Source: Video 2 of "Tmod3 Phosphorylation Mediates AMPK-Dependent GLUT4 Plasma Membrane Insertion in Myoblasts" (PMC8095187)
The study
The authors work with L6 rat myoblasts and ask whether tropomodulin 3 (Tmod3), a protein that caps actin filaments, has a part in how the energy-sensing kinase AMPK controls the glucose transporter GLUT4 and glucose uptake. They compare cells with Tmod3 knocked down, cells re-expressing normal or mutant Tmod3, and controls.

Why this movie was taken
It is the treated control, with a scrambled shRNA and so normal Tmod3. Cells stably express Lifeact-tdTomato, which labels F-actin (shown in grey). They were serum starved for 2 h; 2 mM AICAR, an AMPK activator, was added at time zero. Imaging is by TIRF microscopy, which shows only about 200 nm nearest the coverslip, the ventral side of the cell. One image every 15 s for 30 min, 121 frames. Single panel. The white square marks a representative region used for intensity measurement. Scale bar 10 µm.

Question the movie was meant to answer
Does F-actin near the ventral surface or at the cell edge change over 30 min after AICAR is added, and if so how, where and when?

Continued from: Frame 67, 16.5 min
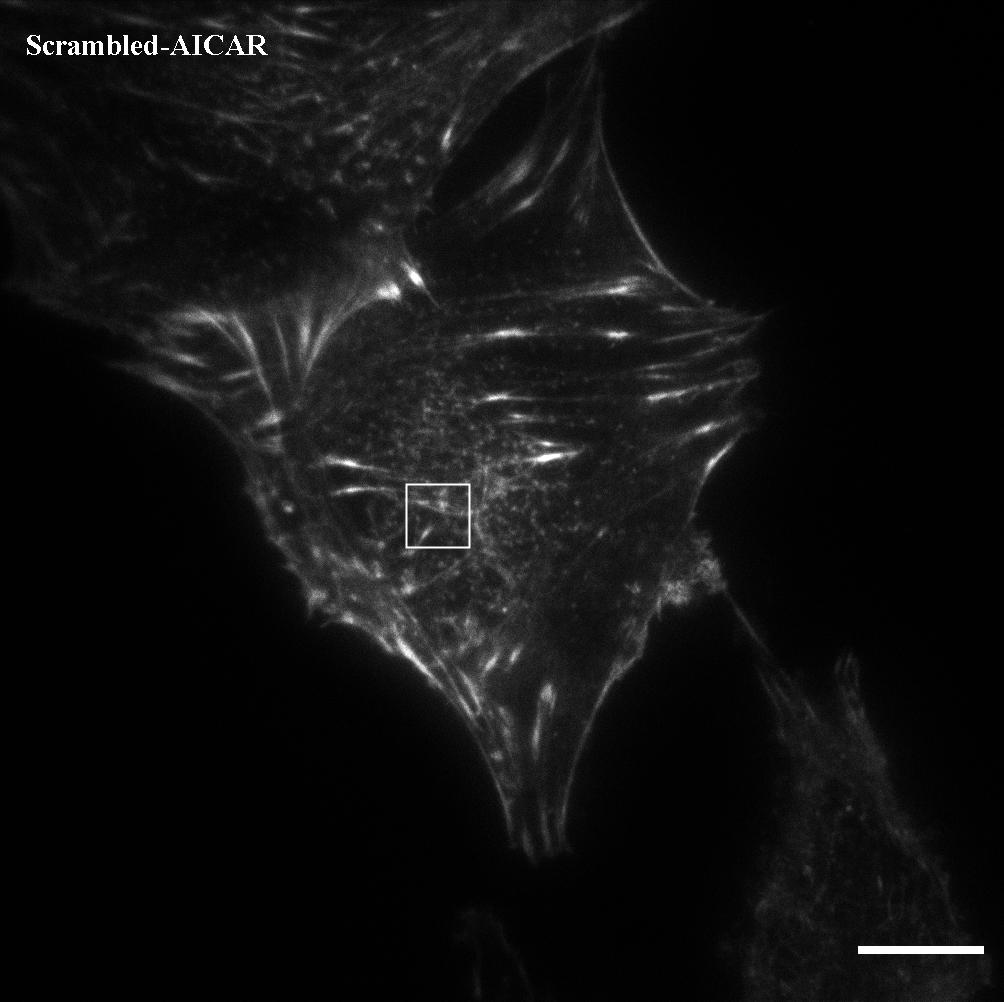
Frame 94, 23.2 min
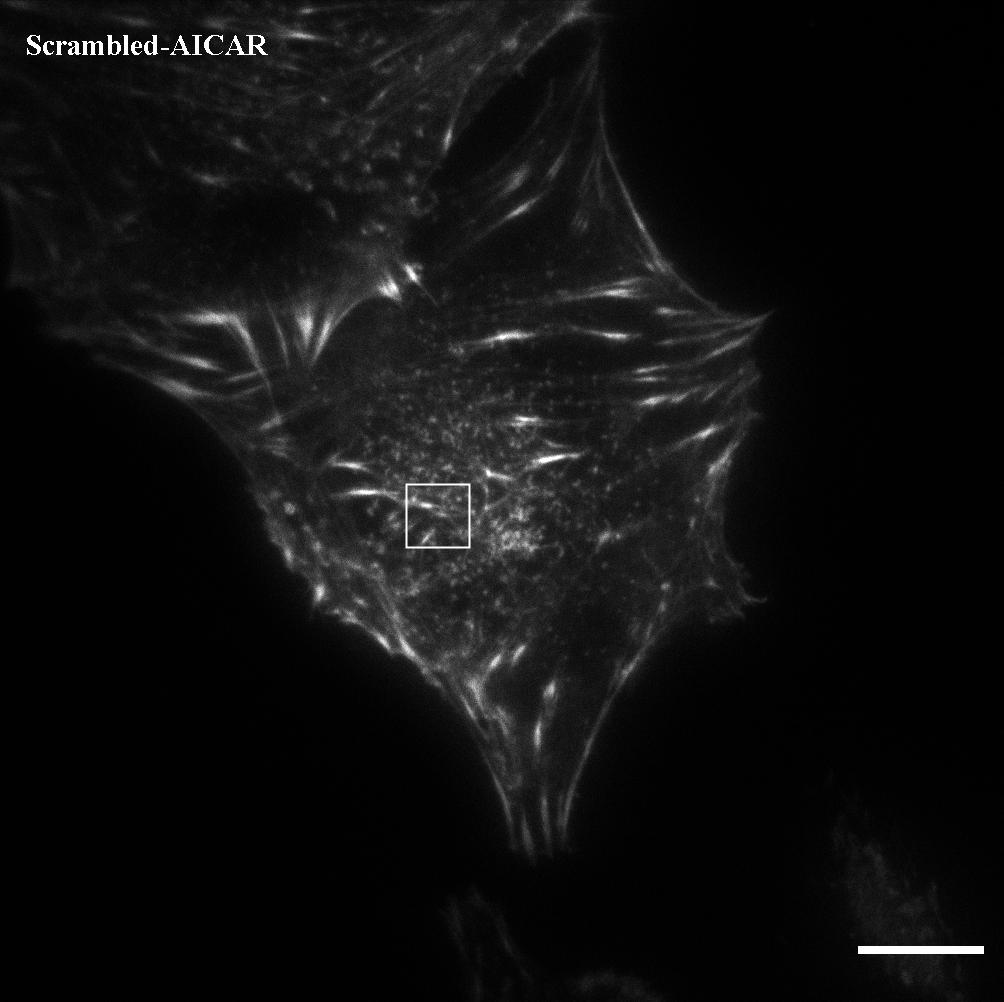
The cell drives its bulge further out before the wave of actin assembly is spent there, while a second burst begins in the central cortex. From 16.5 min the granular F-actin gathers into a crescent at the front and advances about another 3 µm, reaching 6 to 7 µm beyond the original margin by 20.5 to 21.8 min. It then thins between about 21 and 22 min into a sparse, pointed lobe with fine spikes. The lobe outlasts the dense actin that probably built it, perhaps held by new adhesions; in other cells integrins engage behind such ventral waves (PMC3206032). The thread to the neighbour fades by about 19 min, before that cell's footprint retreats, so continuing contact was not needed for the bulge to advance.

Beside the square, puncta have been accumulating, and from about 21 min they condense into a granular cluster, dense by 22 min and broader, still dense, at 23.2 min. Sparse cortex separates it from the lobe, suggesting fresh, probably branched nucleation. The surrounding mesh is more punctate, while strands inside the square persist and F-actin there edges up by less than a tenth over the start. Recurrent bursts fit an excitable cortex, but do not show that AMPK excited it.

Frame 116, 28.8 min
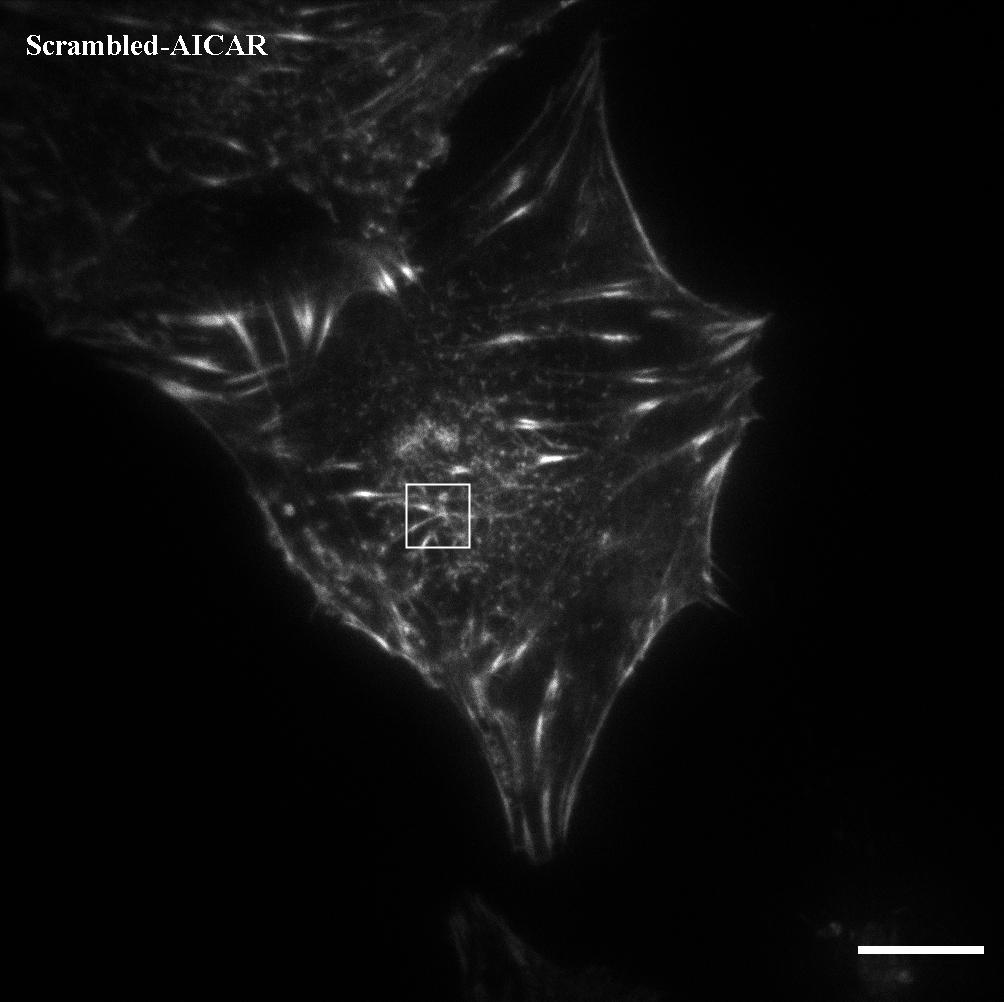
The central cortex is still excitable: one burst of actin assembly ends and another ignites on a different side of the square. The cluster beside the square drifts about 2 µm outward, has shrunk by 26 min to a small ring and disperses by about 27 min. A new granular patch forms above the square from 27.5 min and is dense by 28.5 min. The gap between them suggests fresh nucleation, probably branched, although a wave hidden in the intervening mesh is possible.

At the margin, the sparse lobe has withdrawn by roughly 3 µm to a few spikes, leaving a smooth, actin-lined concave edge. Tension has probably pulled the lobe back, but only partly: the new edge still lies about 3 µm beyond where it was at the start. New adhesions may hold this retained strip.

Inside the square, converging strands become more distinct and F-actin is now about a fifth above its starting level, suggesting filament bundling and a local gain. Among the anchored bundles, the large one along the upper margin keeps only about a quarter of its early signal while others beneath it have brightened. The cell is thus reorganising both pools, and AMPK's role remains unproven without an untreated comparison.

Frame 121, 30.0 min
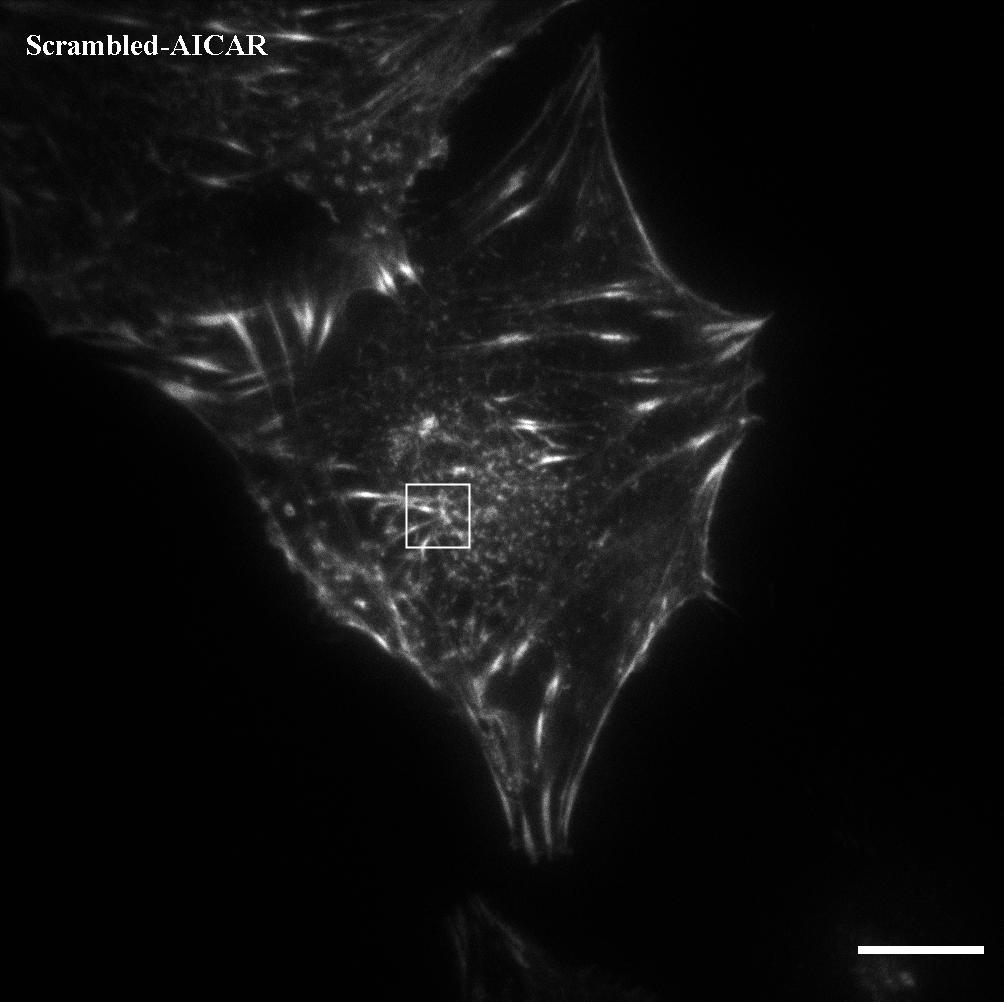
The cell ends the recording by dismantling its latest central actin burst while the cortex beside it fills with F-actin puncta. The granular patch above the square stays dense until about 29.8 min, then breaks up by 30 min into a small bright remnant among sparse puncta. It therefore lasted only about 2.5 min, which fits assembly soon overtaken by severing or depolymerisation. Puncta on the far side of the square grow denser and spread toward the tail from about 29.2 min. This could be another burst starting or a diffuse wave, and the recording stops too soon to tell.

Inside the square, converging strands persist and merge with this denser mesh, and F-actin there ends about a quarter to a third above its starting level, a clear late local gain. The margin stays where it settled, with a few spikes, still about 3 µm beyond its original line. Over 30 min after AICAR, the cell reorganised its fast cortical pool through transient bursts, extended one protrusion that it kept in part, and shifted actin between anchored bundles. In the study's companion recordings, an untreated cell with re-expressed Tmod3 makes a similar wave and bulge, and a Tmod3-depleted cell makes a similar ring-like burst, so these events cannot be assigned to AMPK or to normal Tmod3.

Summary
This myoblast's ventral actin has two pools: crosslinked bundles that bear tension and turn over slowly, and a fine cortical network that remodels within seconds to minutes. For roughly 3 min after AICAR, the network mainly fluctuated around baseline. From 3 min it opened into shorter filaments and puncta; above the square it had lost about a quarter of its F-actin by 15 min. From about 5.8 min actin assembled beside a bundled corner, and by 7.5 min at a second focus about 5 µm away. These merged near 10 min, hollowed into a ring by 11 min and travelled at about 1 µm/min to the margin. A bulge there stood about 3 µm out by 16.5 min and 6 to 7 µm out by about 21 min, then thinned and half withdrew. Separate central bursts followed from about 21 and 27.5 min. Probably, branched nucleation drove each burst and delayed disassembly ended it.

The slow pool also changed: one large bundle lost about three quarters of its signal, mostly between 6 and 18 min, while others strengthened after about 18 min.

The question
Partly answered. Yes, F-actin changes in both places. In the ventral cortex, the mesh opens from 3 min and bursts follow; inside the square F-actin dips by about a tenth near 8 min, recovers by 17 min and ends a quarter to a third above its start. The whole field also brightens and dims about every 2.5 min, so single frames mislead. At the edge, the wave built a protrusion that peaked around 21 min and left the margin about 3 µm further out at 30 min; the upper concave margin advanced about 2 µm, mostly between 9 and 22 min. The frames at 0, 7.5, 20.5, 23.2 and 30 min show this best.

The bursts are not specific to AICAR. In the study's recordings, an untreated cell with re-expressed Tmod3 makes a wave that reaches the margin, builds a bulge and partly withdraws, much as here, although no such wave was evident in the untreated scrambled cells. A Tmod3-depleted cell given AICAR makes a ring-like burst too. Whether AICAR changes their frequency, or raises F-actin overall, needs a pre-AICAR period and many cells; so does any role of Tmod3.

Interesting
1. The cell produces repeated, local actin bursts, one of which travels to the margin. This suggests a cortex that is excitable even without AICAR, whose bursts might locally open the barrier to GLUT4 vesicles. I am confident of the bursts but unsure of their purpose. Imaging Lifeact with GLUT4 and Arp2/3 markers, with CK-666 and an AMPK inhibitor, would test this.

2. The cell shifts actin among its anchored bundles while the nearby margin advances and stays. This may reflect redistributed tension as adhesions remodel. Confidence is moderate to good: a neighbouring cell did not dim, so bleaching is unlikely to explain the fading bundle. Paxillin imaging with traction force microscopy would test it.

3. A small actin ring, about 1 µm across, near the cell's ruffled side stays in almost the same place throughout the 30 min, drifting by about half a micrometre and outlasting every burst. It may be a podosome-like structure or a stalled endocytic site. I am sure it persists but unsure of its identity. Cortactin, vinculin and clathrin markers would distinguish these.

